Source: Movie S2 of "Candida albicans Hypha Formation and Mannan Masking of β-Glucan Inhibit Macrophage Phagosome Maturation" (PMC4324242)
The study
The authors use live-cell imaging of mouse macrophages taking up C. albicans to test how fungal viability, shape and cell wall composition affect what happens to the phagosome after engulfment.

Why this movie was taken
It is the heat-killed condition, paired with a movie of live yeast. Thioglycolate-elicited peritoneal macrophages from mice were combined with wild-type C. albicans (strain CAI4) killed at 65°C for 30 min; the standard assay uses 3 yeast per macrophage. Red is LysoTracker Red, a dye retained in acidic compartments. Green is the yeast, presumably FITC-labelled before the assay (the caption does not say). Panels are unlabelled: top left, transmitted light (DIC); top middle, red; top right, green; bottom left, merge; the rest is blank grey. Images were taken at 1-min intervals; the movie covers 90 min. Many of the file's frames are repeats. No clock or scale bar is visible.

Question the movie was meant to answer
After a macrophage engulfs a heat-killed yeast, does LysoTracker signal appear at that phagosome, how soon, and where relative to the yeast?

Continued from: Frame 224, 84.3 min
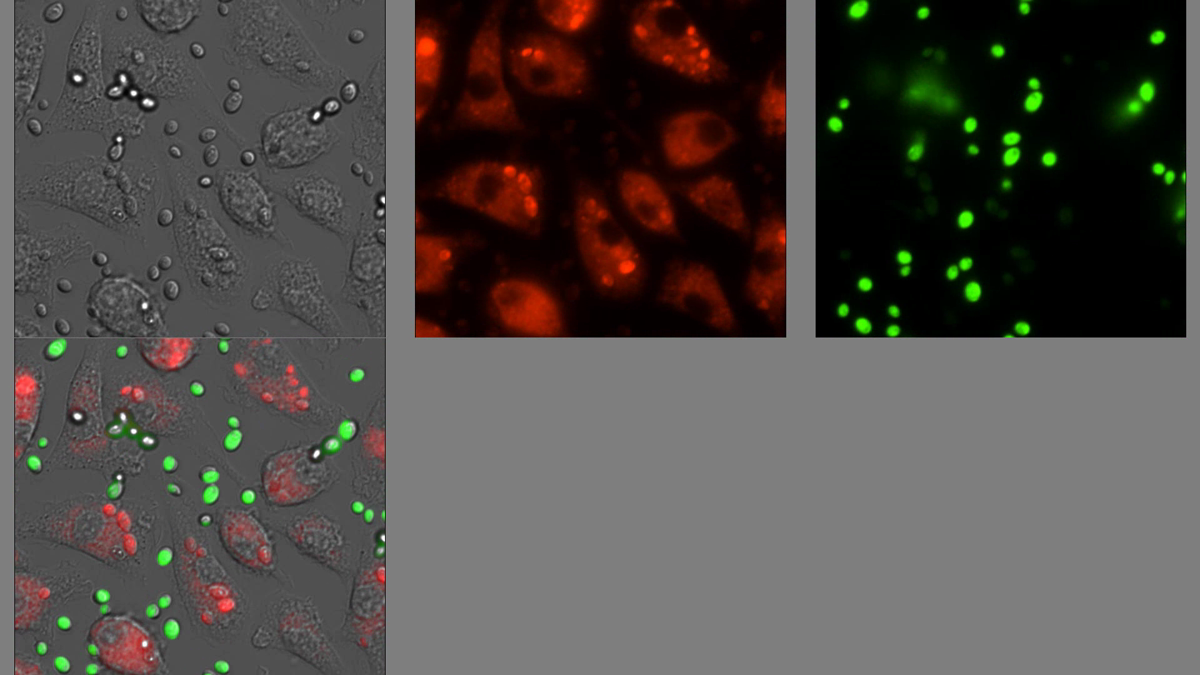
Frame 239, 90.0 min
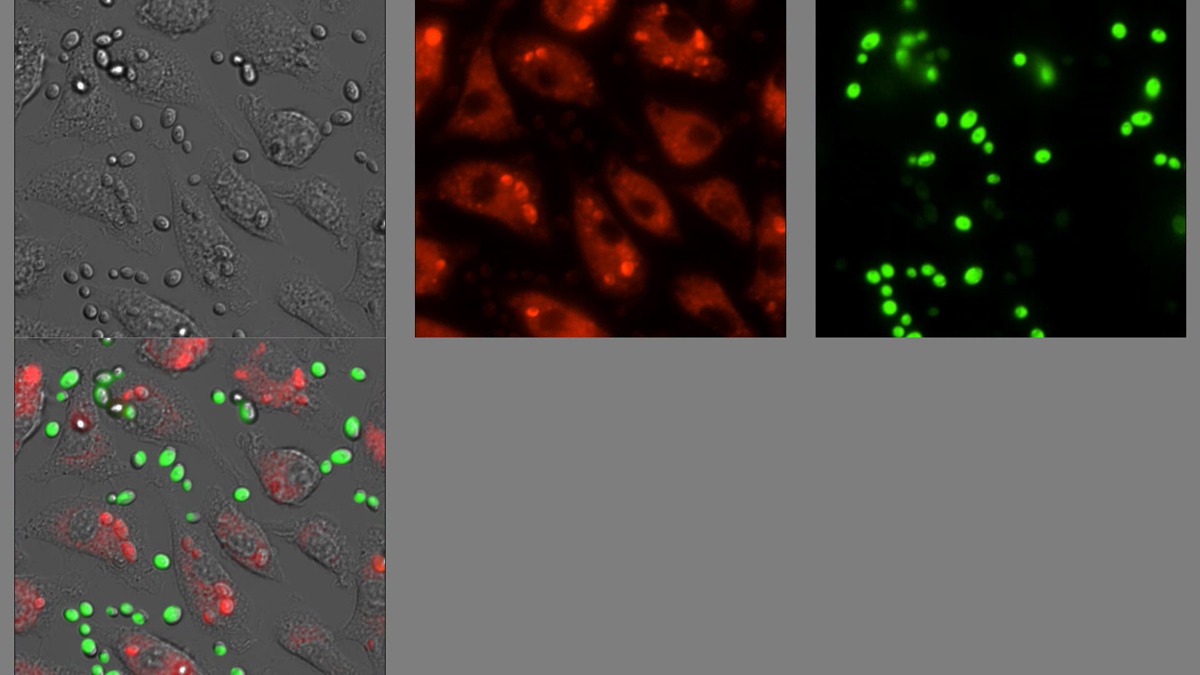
The lowermost macrophage engulfs and acidifies one more heat-killed yeast as it spreads. The yeast is still bright at its margin at 87.0 min. By 87.4 min it has dimmed and a C-shaped LysoTracker patch edges it; the patch is bright at 88.1 min and the yeast is nearly undetectable by 90.0 min. Neighbouring yeast stay bright, so acid quenching, if the label is FITC, again fits best. The rounded cell flattens over the same minutes, so actin-driven protrusion could have helped enclose it.

The pear-shaped macrophage fails to take up its tethered chain: by 89.2 min the yeast near it are sharp and bright, without LysoTracker. A refractile, blurred pair reaches the upper-right macrophage's margin, also unacidified.

The older phagosomes persist, the three-yeast chain's for over 45 min. Several of their LysoTracker spots have weakened, the chain's outermost by about 30% and the tapered cell's front pair by about half since 50 min, yet their yeast label has not recovered. They are therefore probably still acidic, with dye lost or bleached. Across the movie, LysoTracker appears over internalised heat-killed yeast within minutes of apparent uptake and generally lasts, while capture-to-uptake is slow and often fails. Where its start is visible, LysoTracker often begins as a one-sided patch or partial ring at the yeast's edge, then covers the yeast.

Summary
Mouse macrophages tether heat-killed yeast, sometimes engulf them, and then acidify the phagosome, probably through V-ATPase pumping and lysosome fusion. Most yeast began outside, though three macrophages probably held one already. The tapered macrophage acidified one by 3.8 min, and a cell at the field edge another from 9.1 min. Surface contact then often failed or stalled, and yeast riding high stayed refractile without LysoTracker spots. Later uptake included a pair at the tapered cell's front, acidified only briefly at first (from 31.8 min) and lastingly from 43.9 min, one yeast each in the right-edge and upper-right macrophages (38–41 min), a three-yeast chain in the left-hand spread cell (40.8–43.9 min), and two long-tethered yeast in the tapered cell (45.4–51.8 min). After a lull, the upper-left elongated macrophage took two more at 75.6–76.4 min, and the lowermost cell one at 87.4 min. Internalised yeast lost their label while staying in focus, which fits acid quenching if it is FITC. That label did not recover in stable phagosomes, the chain's for over 45 min, although several LysoTracker spots slowly weakened. Yeast outlines stayed visible, and many yeast remained outside.

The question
Mostly answered. LysoTracker does appear at internalised heat-killed yeast: none marks the captured yeast at 16.6 min, whereas bright spots match the dim chain and the tapered cell's yeast at 51.8 min and persist at 90.0 min. Signal is usually present in the first image or two in which a yeast is in focus inside the cell, as its label starts to fall, and nears its maximum 2–4 min later. True timing after engulfment is less certain, because sealing is never visible and images are about a minute apart. Where the start is visible, the signal often begins as a one-sided patch or partial ring at the yeast's edge (9.1, 31.8, 38.2, 45.4 and 87.4 min), then covers the yeast body. This widefield-like view cannot fully separate dye inside the yeast from dye above and below it.

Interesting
1. Capture, not acidification, seems to limit uptake: one yeast waited about 29 min on the tapered macrophage, many contacts failed, and one stayed high on the upper-left cell from about 40 min to the end. Receptor engagement may need to reach a threshold. I am fairly confident of the delay, less of its cause. A membrane dye plus an outside-only yeast stain would time sealing, and dectin-1 blockade would test the receptor.

2. The pair at the tapered cell's front acidified at 31.8–32.9, 34.8 and 40.8 min, losing LysoTracker and regaining label each time within about a minute, before staying acidic from 43.9 min. Both yeast changed together and in focus, so I am fairly confident that acidity reversed. Brief pH losses are known from phagosomes stretched by growing *C. albicans* hyphae [PMC6134096], but these yeast are dead; a shared compartment that had not closed, or that opened and resealed, is my guess. Ratiometric pH-sensing yeast, a fluid-phase tracer and a membrane-damage marker such as galectin-3 would test it.

3. LysoTracker comes to fill engulfed killed yeast. In the paired live-yeast movie, the label outlines the yeast wall and engulfed yeast mostly stay dark in LysoTracker, sometimes with a bright rim; here the label fills the whole yeast. Killed cells may be permeable, letting label, protons and dye enter, so the yeast itself could become an acidic dye store. Confidence is moderate to low without optical sections, and live yeast may also acidify less. Confocal imaging of live and killed yeast with a phagosome membrane marker, with and without bafilomycin, would test it.

